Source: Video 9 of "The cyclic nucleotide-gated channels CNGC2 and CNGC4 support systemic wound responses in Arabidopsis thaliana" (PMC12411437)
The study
The authors wound a leaf or the root of wild-type plants and CNGC mutants, then measure defence-gene expression and image calcium elsewhere in the plant, to test whether any of these channels take part in long-distance wound responses.

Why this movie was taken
It is the root-wounding recording for the mutant cngc2-1, to be compared with wild type and other mutants. A whole plant, about 2 weeks old and grown on gel medium, expresses the calcium sensor GCaMP3 throughout (green, brighter when calcium rises; colour bar from low to high). The main root is crushed with tweezers; the exact frame and position of the wound are not given. Single panel, widefield fluorescence on a zoom microscope. One image every 2 s; the printed clock (min:s) runs from 00:00 to 03:58. Scale bar 1000 µm. Brightness was increased linearly for viewing.

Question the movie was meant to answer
In a cngc2-1 plant, does calcium change in the root and leaves after the main root is wounded, and if so where, when and for how long?

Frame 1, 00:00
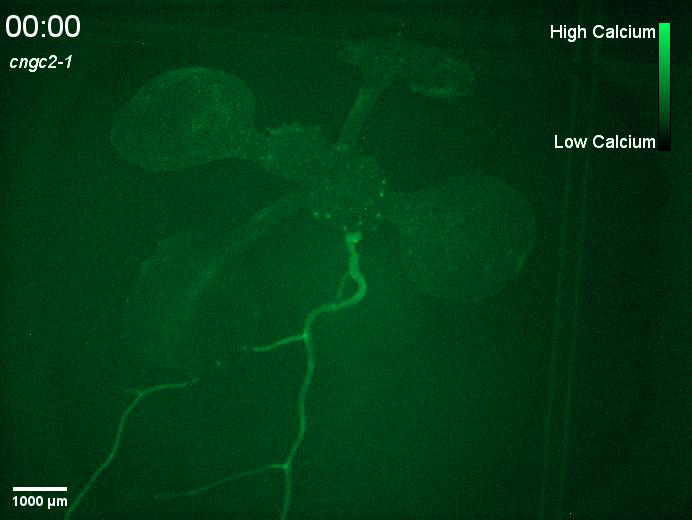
This young Arabidopsis plant is one connected body: a rosette of a few leaves whose veins join through the short stem and hypocotyl to a main root with lateral branches. Its cells hold cytosolic calcium very low, against far higher levels in the wall and vacuole, so opening channels can raise it within seconds. GCaMP3 reports that rise. In wild-type plants studied elsewhere, wounding releases glutamate and disturbs pressure in the vasculature; glutamate receptor-like channels then help carry calcium and electrical signals to distant leaves, where defence genes switch on. CNGC2 is a plasma-membrane channel linked to calcium entry, and cngc2-1 lacks its normal function. Crushing the main root will test whether a root-to-shoot signal can still start, travel and enter leaves without it.

The plant appears to be at rest: no tweezers or crush site is visible, and no bright front marks the root or veins. The leaves and petioles are dim, while the main root glows moderately, somewhat more strongly toward the rosette, and the laterals more weakly. Those differences need not mean different resting calcium, because GCaMP3 is a single-intensity sensor, and expression, tissue thickness and chlorophyll absorption probably contribute. One frame cannot prove a resting state, but it supplies the baseline for each organ.

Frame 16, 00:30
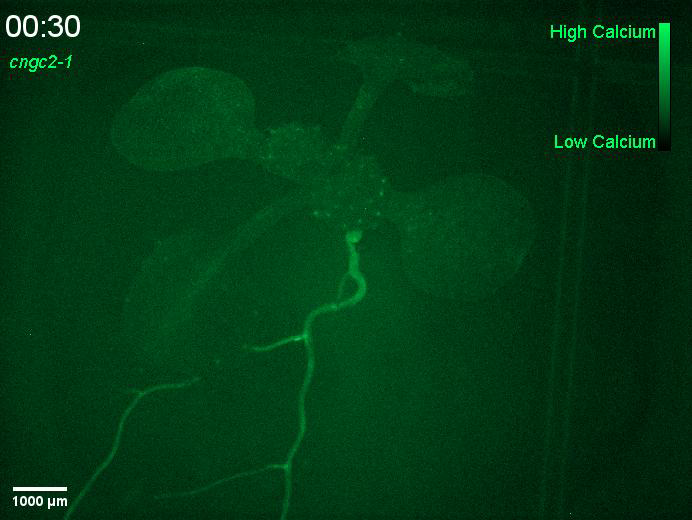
The plant still appears to be at rest. Over these 30 s no GCaMP3 front moves along the main root, through the hypocotyl or into a petiole or leaf vein, and no tweezers or crushed tissue are visible. In wild-type plants studied elsewhere, root or leaf wounding raises calcium near the injury within seconds, so this quiet stretch most likely precedes the wound. It therefore says nothing yet about whether loss of CNGC2 blocks the signal.

The steady root signal supports reading its glow as a baseline. One possible exception is the base of the upper lateral root, where a short stretch beside the main root looks slightly brighter by 00:30. It does not spread, and could be a small spontaneous calcium fluctuation or a slight change in focus. The leaves look marginally dimmer, probably from sensor bleaching or focus rather than falling calcium. The fixed bright points around the rosette centre hold their places, so they do not behave like a travelling signal.

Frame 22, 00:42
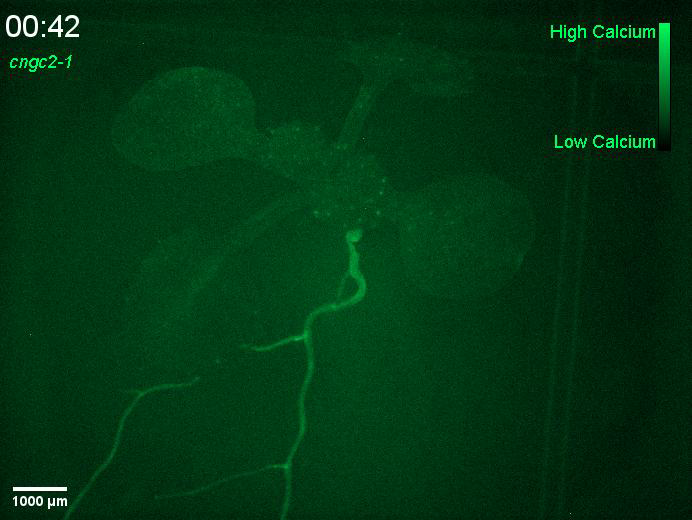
The plant still shows no wound response: from 00:30 to 00:42 no GCaMP3 front moves along the main root, into the hypocotyl or out through the petioles, and no tweezers or crushed tissue are visible. The main root and its laterals hold their earlier signal, so calcium in their cells is probably still at its resting balance, with pumps and exchangers removing what leaks in. This extends the baseline but does not yet test signalling without CNGC2.

The short bright stretch at the base of the upper lateral root looks slightly weaker by 00:42 and has not spread. That fits a small local calcium fluctuation better than the start of a long-distance wave, although a slight focus change could look the same. The leaves and petioles vary faintly from image to image without a lasting rise or any vein pattern, so they give no evidence of calcium entry there.

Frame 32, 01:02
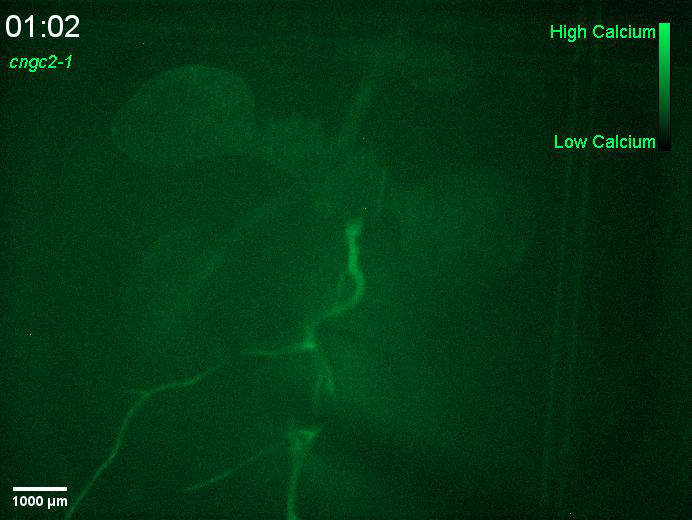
The main root is now being wounded. It is intact at 00:56, but by 00:58 the dark shadow of the tweezers crosses it just above the lower lateral root. By 01:02 the root is bent and pulled out of line on both sides of that gap. Crushing probably bursts cells there and abruptly disturbs xylem pressure, releasing cell contents such as glutamate, the likely triggers for calcium entry in neighbouring cells.

GCaMP3 does not yet show a clear travelling front. The flared signal just below the gap and the bright junction with the upper lateral could be early calcium rises, but squeezed or folded tissue and lost focus could look the same. The leaves stay dim and blurred, with no vein pattern, so no signal has visibly reached them within about 4 s of contact. The outlying root segment now reaches almost to the end of the upper lateral and lines up with it, suggesting they are one root whose connecting stretch lies out of focus, although added calcium signal there cannot be excluded.

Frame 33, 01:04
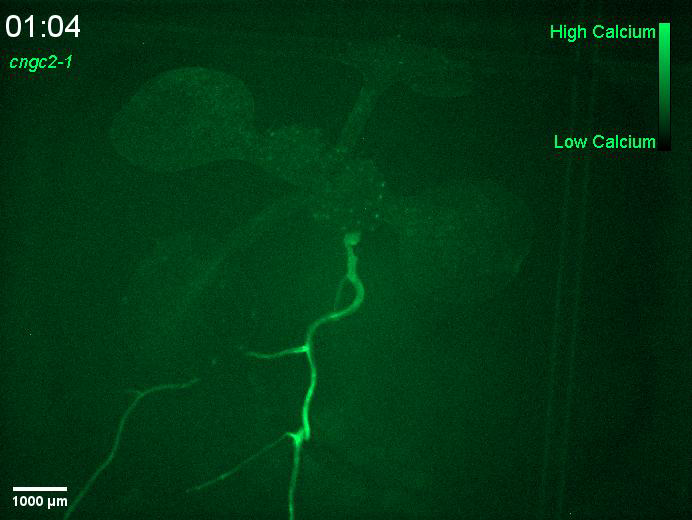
The crushed root of this cngc2-1 plant now appears to raise calcium on both sides of the wound. The tweezers have gone, leaving a sharp sideways step at the lower lateral junction, where the root is badly crushed or severed: that junction now lies roughly 0.6 mm closer to the shoot and the root above is drawn about 0.2 mm toward it. GCaMP3 is brightest in the stump just above this step and in the junction just below, and the rise fades up the main root, reaching the upper lateral and weakly beyond. Refocusing sharpens everything, but this gradient is the reverse of the resting glow, which was slightly stronger toward the rosette, so a real rise is likely. Below the injury the main root doubles its signal and the lower lateral brightens too, so the response also spreads rootward. Calcium probably enters the damaged cells directly and their neighbours through other channels opened by glutamate or pressure change, so local entry does not seem to need normal CNGC2.

The root nearest the hypocotyl stays moderate, and leaf outlines return without bright veins, so the shoot shows no response yet. The upper lateral's connecting stretch has faded again, which favours focus over calcium for its appearance at 01:02.

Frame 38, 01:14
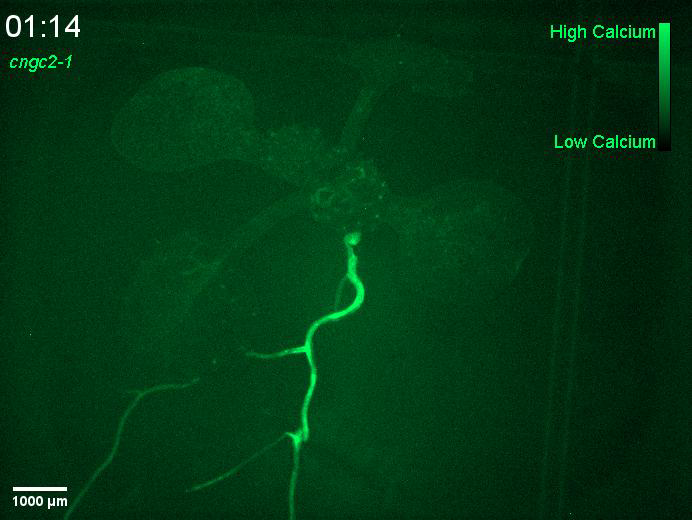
The cngc2-1 plant is now carrying its wound signal up the root and, it appears, into the shoot. From 01:04 to 01:10 the GCaMP3 rise climbs past the upper lateral and around the bend, and by 01:12 the root up to the rosette base is bright. Covering roughly 4–5 mm within about 10 s of wounding suggests several tenths of a millimetre per second, too fast for simple diffusion. A pressure change or glutamate moving in the vasculature, opening glutamate receptor-like channels along the way, is a likely carrier.

At 01:14 curved bright strands abruptly appear in the rosette centre, with faint branching lines in the lower left leaf and weaker traces in the right leaf. Calcium is probably rising around the veins of petiole bases and some leaves, although a small focus shift could contribute. The upper left leaf remains unchanged. Normal CNGC2 is therefore not essential for root transmission, nor apparently for shoot entry; its effect on strength or speed needs the wild-type comparison.

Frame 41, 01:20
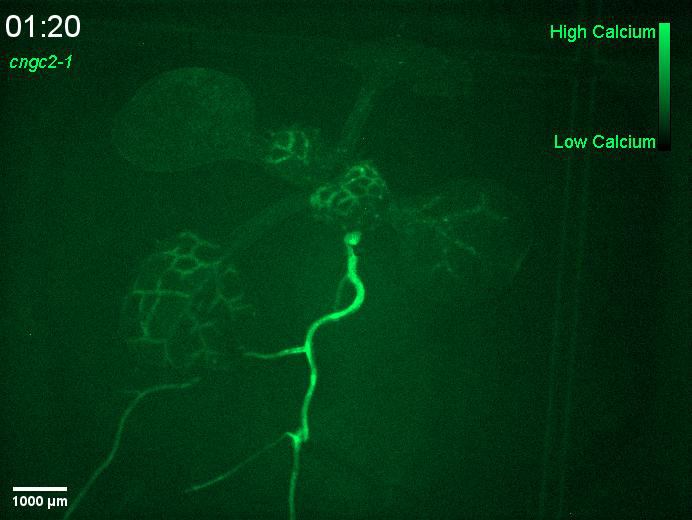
The cngc2-1 plant's wound signal is now spreading through the veins of several leaves. In the lower left leaf, GCaMP3 lights the veins nearest the petiole first, then by 01:18–01:20 a looped network across the blade, about 1.5–2 mm in 4–6 s. This pace resembles that in the root, suggesting that a vascular carrier, probably pressure or glutamate, triggers calcium entry as it passes. The tissue between veins stays dark, so the response is still confined to cells in or beside the veins. This ordered spread makes focus an unlikely explanation.

The right leaf's main branches and a small upper leaf follow by 01:18. The strands in the rosette centre form closed loops, so they are more likely veins of small young leaves than the petiole bases I suggested. The rounded upper left leaf, possibly a cotyledon, and the uppermost leaf show no veins, perhaps because their vascular connections differ. In the root, the stretch nearest the wound is already dimming and has lost about a third of its rise, while the part next to the rosette is still climbing, so calcium removal begins where the signal began. Shoot entry therefore does not require normal CNGC2.

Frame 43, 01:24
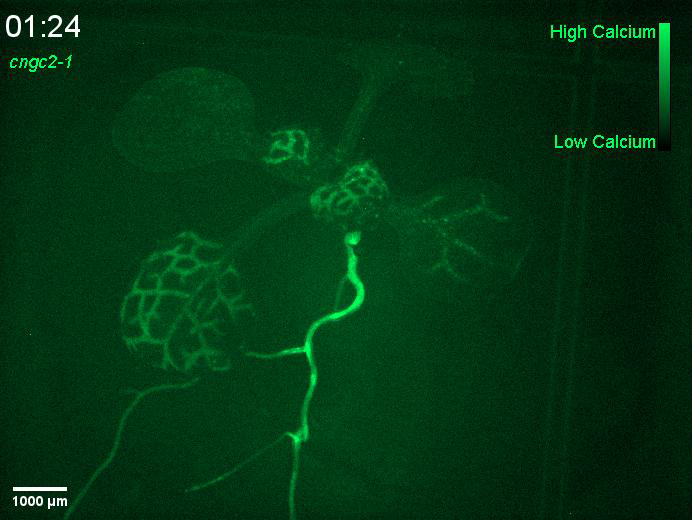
The cngc2-1 plant's lower left leaf is now responding through nearly its whole vein network, while its newest calcium rises appear near the margin and along the central vein. At 01:20 GCaMP3 was still faint at the outer edge and tip; by 01:22–01:24 these veins brighten and join into loops. A diagonal strand continuing the petiole's line, probably the midvein, emerges after many finer veins. That need not mean it responded last, because its deeper position could hide an earlier rise; the same may explain why the petiole stays dim although it presumably carried the signal.

The small upper leaf brightens further and the right leaf's branches become more continuous, so calcium entry is still outpacing removal there. In the root, the stretch beside the wound has now lost about half its rise, while from the upper lateral to the rosette the signal stays near its maximum. Tissue between veins stays dark, and the rounded upper left and uppermost leaves still show no veins. About 26 s after tweezer contact, the signal has covered roughly 9–10 mm from wound to leaf edge without normal CNGC2.

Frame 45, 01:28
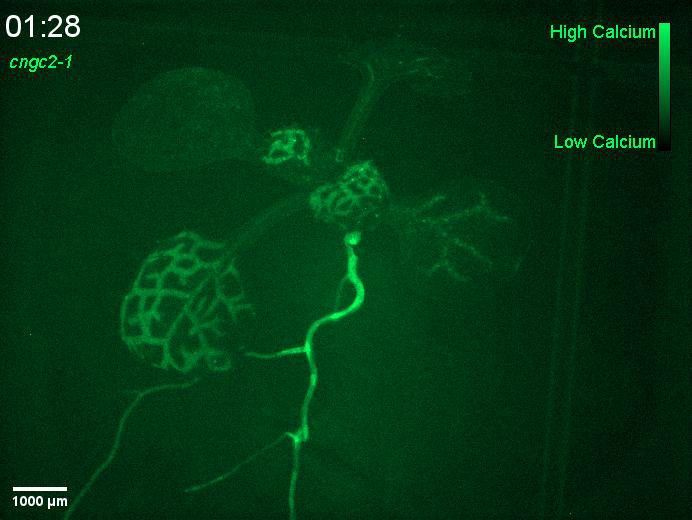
The cngc2-1 plant is now extending its wound response into the uppermost leaf. GCaMP3 picks out a faint line at the top of its petiole by 01:26, and by 01:28 that line curves into the blade and splits into several strands, about 30 s after tweezer contact. This corrects my suggestion that this leaf might lack a suitable vascular connection: its response was delayed, not absent. Leaves probably differ in how directly their veins join the wounded root's vasculature, or in how strongly their cells respond.

In the lower left leaf, the veins become fuller and more continuous, including the central strand, while the network extends little further. Cells along the veins are probably still gaining calcium, with perhaps their immediate neighbours joining in, but the tissue between veins remains dark. The right leaf and small leaves stay active without a clear recovery, and the rounded upper left leaf still shows no veins. The root, by contrast, keeps dimming from the wound up toward the upper lateral while the part nearest the rosette holds near its peak, so recovery follows the wave's own path. Loss of normal CNGC2 therefore does not restrict the signal to one side of the rosette.

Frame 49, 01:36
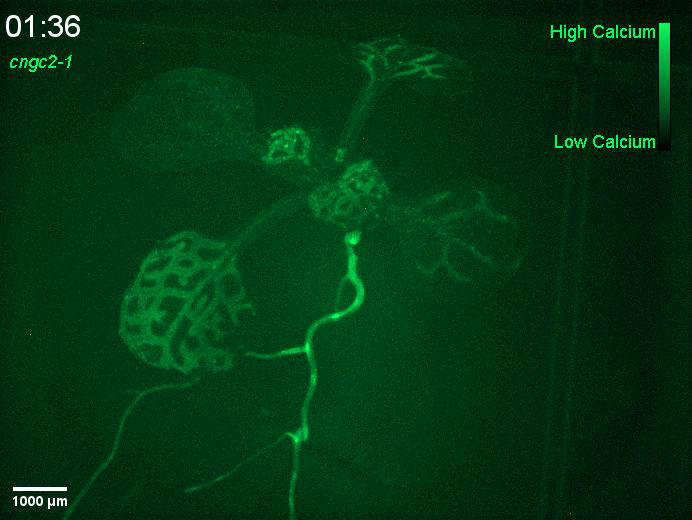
The cngc2-1 plant's wound response is changing from spread along veins to spread outward from them. In the lower left leaf, GCaMP3 signal broadens around nearly every vein between 01:28 and 01:36, shrinking the dark islands while the network's outline hardly grows. Neighbouring mesophyll cells are probably now taking in calcium, triggered by a messenger such as glutamate leaking from the vasculature. This sideways step covers only about 0.03–0.04 mm on each side in 8 s, some 4–5 µm/s, or roughly a hundredth of the pace along the veins. Cell-to-cell waves that need the channel GLR3.3 begin at a similar 7.5 µm/s in other work (PMC9586480). The petiole also brightens modestly, in line with a deep or delayed response there.

The uppermost leaf strengthens steadily, its few strands becoming a branched fan. In the right leaf, signal moves outward into curved veins near the margin while inner branches fade, and the young leaves at the rosette centre dim slightly. The whole root above the wound is now dimming as well, including the part nearest the rosette. Pumps are probably starting to restore calcium where it rose first, though blur could contribute in the leaves. The rounded leaf still shows no veins.

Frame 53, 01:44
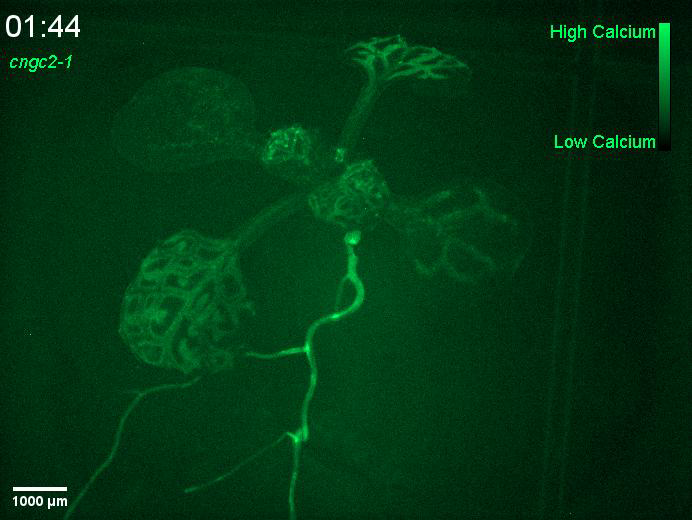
The cngc2-1 plant's lower left leaf is passing its peak along the veins while calcium still spreads outward. Between 01:36 and 01:44, GCaMP3 dims along most veins there, including the thick strands toward the tip, while signal creeps further into the dark islands. By 01:44 several islands have thin brighter rims beside duller veins, as expected if cells that responded first are pumping calcium out while mesophyll further away is just responding. Slight blur could soften the contrast, but would not readily make these rims. The petiole brightens a little more.

The uppermost leaf, which started later, is still rising: its branches thicken and reach further along the blade. Each leaf therefore seems to run its own rise and recovery, timed from arrival. The right leaf's outer veins persist, broader and fainter. In the rounded leaf, faint specks and a weak line along the blade appear from about 01:40, possibly a late, weak response. The root is recovering too: beside the wound it levels off at a reduced signal, while the stretch from the upper lateral to the rosette keeps falling.

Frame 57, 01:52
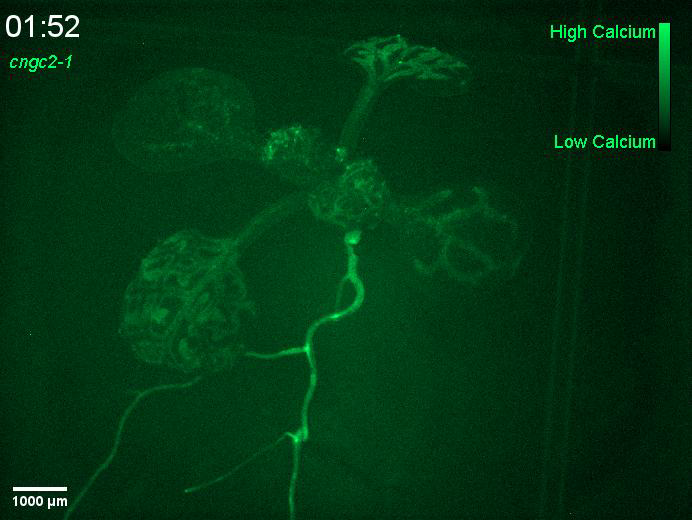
The cngc2-1 plant's lower left leaf is now clearly recovering along its veins, while the last calcium rises linger in the tissue between them. From 01:44 to 01:52 GCaMP3 falls steadily through most of the network, until the vein pattern breaks up. What remains is mainly patches and thin rims inside the former dark islands, some brighter than the veins beside them. This reversal supports an outward-moving response: vein-associated cells, which rose first, are probably pumping calcium into the vacuole and wall, while mesophyll reached later is still near its peak.

The uppermost leaf appears to be entering the same phase, its sharp branches becoming broader and duller with little further extension. The small upper leaf also loses its network, leaving bright points. The right leaf's outer loops persist as wider bands, and the rounded leaf keeps a weak line, making a slight late response more likely there. The root shows two phases of recovery: most of it has already lost over half its rise, about as fast as the leaf veins, but beside the wound a smaller elevation now holds steady, while the part nearest the rosette still fades.

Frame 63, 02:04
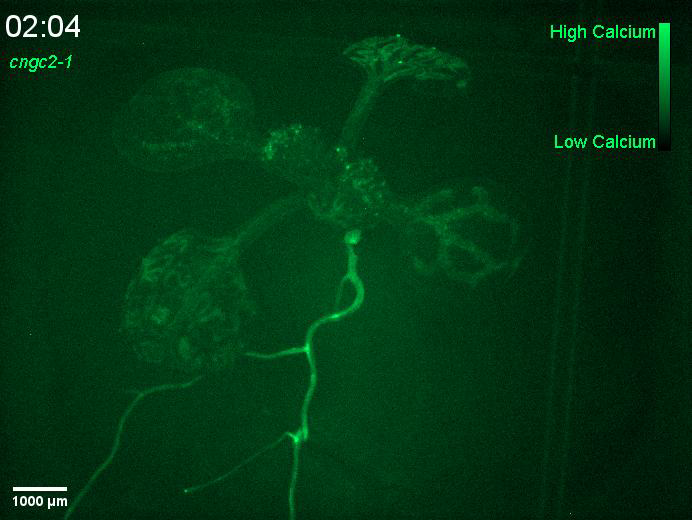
The cngc2-1 plant is now recovering in most of its shoot, about 66 s after tweezer contact, though its leaves remain out of step. In the lower left leaf, the veins lose nearly half of their remaining GCaMP3 rise and the central strand is almost lost by 02:04. The tissue between them holds about level overall, although its brightest patches and rims soften. Mesophyll reached last is therefore probably still balancing calcium entry against removal, with no new wave following. The young central leaves lose their loops, leaving mostly points like the fixed ones seen before wounding, so those need not be wound-induced calcium.

The uppermost leaf dims slowly, its strands now a finer, blurred mesh. The right leaf lags: its bands widen, and the branches near its petiole regain some signal, perhaps from late sideways spread or a small focus change. The rounded leaf's speckled line becomes slightly clearer but stays weak. The root fades further near the rosette but holds a reduced, steady signal nearer the injury, suggesting some prolonged calcium entry or slow clearance there.

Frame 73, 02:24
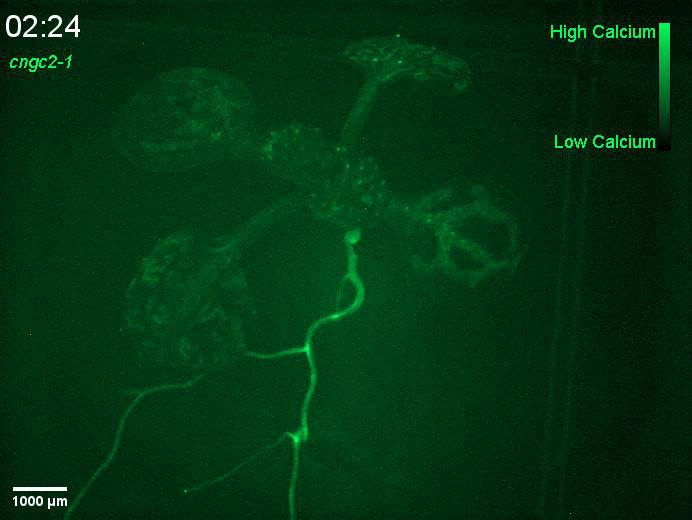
The cngc2-1 plant is now in a slow recovery, about 86 s after tweezer contact, with no new wave entering the shoot. GCaMP3 keeps fading in the lower left leaf, now in the tissue between its veins too, and in its petiole and the uppermost leaf, but less over these 20 s than in the 8 s before 01:52. Calcium removal probably slows as levels near rest, or some entry still opposes it. The young central leaves lose their remaining strands, leaving mainly points.

The right leaf remains out of step. Its broad, grainy bands persist and the signal toward its petiole stays visible, yet the large islands between them remain dark. Sideways spread has therefore gone less far here than in the lower left leaf, perhaps because less messenger arrived or its mesophyll responds less. In the rounded leaf, the line becomes smoother and more continuous, supporting a weak, late response, although focus may contribute. The root has already lost most of its rise but changes little near the injury, so what remains there is a smaller, lasting elevation, while the part nearest the rosette drifts on toward rest.

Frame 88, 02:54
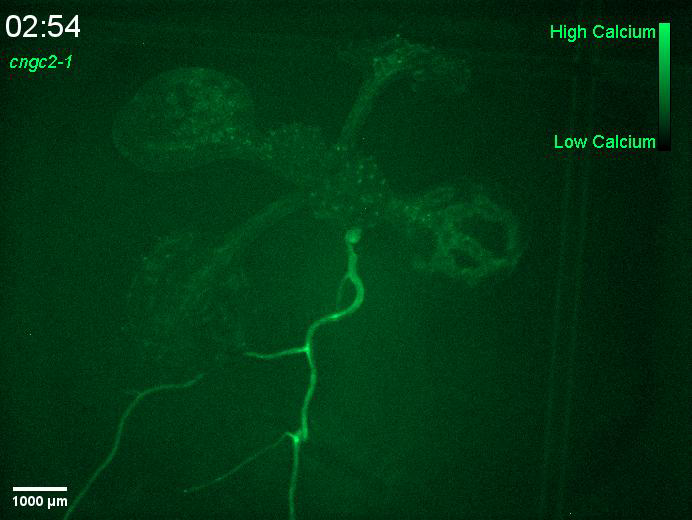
The cngc2-1 plant is now close to rest in its early-responding leaf, about 116 s after tweezer contact, while calcium still spreads slowly in late ones. In the lower left leaf, GCaMP3 loses most of its mottle by 02:54. The petiole and a broad, faint band continuing into the blade are what remain clearest, but both were visible before wounding and are now back near their starting brightness, so they are probably thick tissue at rest. The uppermost leaf dims from its tip back, keeping signal mainly where the petiole enters the blade.

The right leaf behaves differently: its bands widen and the dark islands between them shrink. This corrects my suggestion that sideways spread was limited there; it is slow rather than stalled, as if mesophyll were still being recruited by a weaker messenger supply. The rounded leaf's signal also extends across more of its blade as a diffuse mottle, consistent with weak, late mesophyll entry, although a slightly hazier background may contribute. The root nearest the rosette keeps fading and approaches its starting level, while nearer the wound a reduced elevation persists.

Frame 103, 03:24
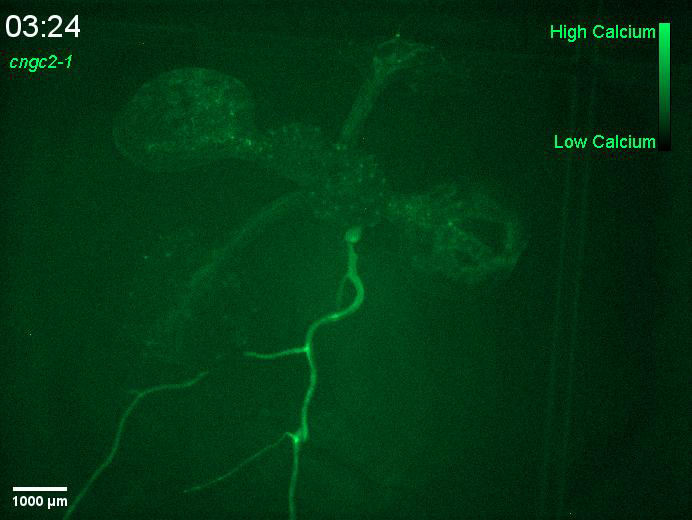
The cngc2-1 plant's late-responding right leaf now joins the recovery, about 146 s after tweezer contact. Its GCaMP3 bands fade gradually between 02:54 and 03:24, while the smaller dark islands become less distinct and one large island persists. Cells near the veins are therefore probably clearing calcium while a little weak mesophyll entry continues. The slow, shallow course, unlike the sharp fall in the lower left leaf, fits weak triggering that recruits cells over a longer time.

The lower left blade is almost back to background, leaving the petiole and midvein band at their resting glow. The uppermost leaf fades more slowly: its blade base is still clearly brighter than before wounding, so some calcium there is probably still raised. The rounded leaf goes the other way, its mottle and basal line still brightening slightly, as if weak entry into its mesophyll continues. The root declines slowly along its length and is almost at its starting level beside the rosette; nearer the wound it stays above it, though the refocusing at wounding may account for part of that excess. No second wave appears.

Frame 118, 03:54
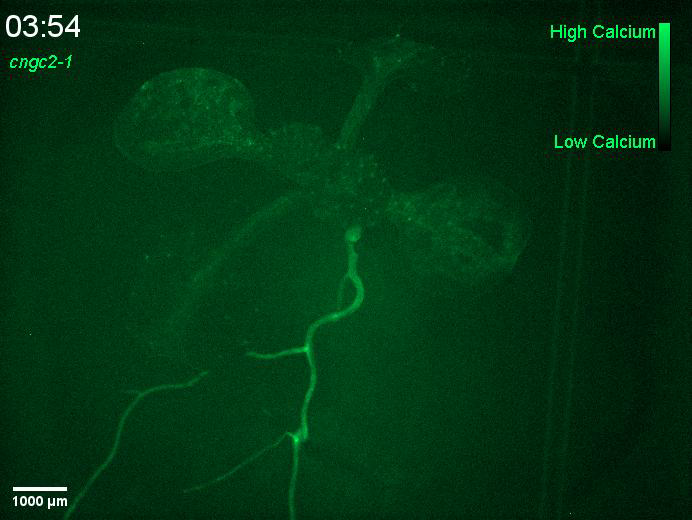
The cngc2-1 plant's right leaf is now well into recovery, about 176 s after tweezer contact, and no new wave enters the shoot. Between 03:24 and 03:54 its GCaMP3 bands keep fading and merge into a faint, even mottle reaching toward the margin, while the large dark island shrinks and blurs. Cells near the veins are probably clearing calcium while weak entry reaches the last mesophyll, although slight defocus would also flatten the contrast.

The lower left petiole and midvein band hold their resting glow, and the uppermost leaf's blade base loses its sharper strands. The rounded leaf is the slowest: its mottle still brightens a little, with new bright patches near its rim, so its response has not yet peaked. The root keeps dimming slowly. Beside the rosette it is back at about its starting level and below the wound nearly so, but from the wound to just above the upper lateral it remains clearly brighter than before, so full recovery there is not captured. Without normal CNGC2, the leaves' calcium rises are therefore transient but staggered; whether their size or duration is altered needs the wild-type recording.

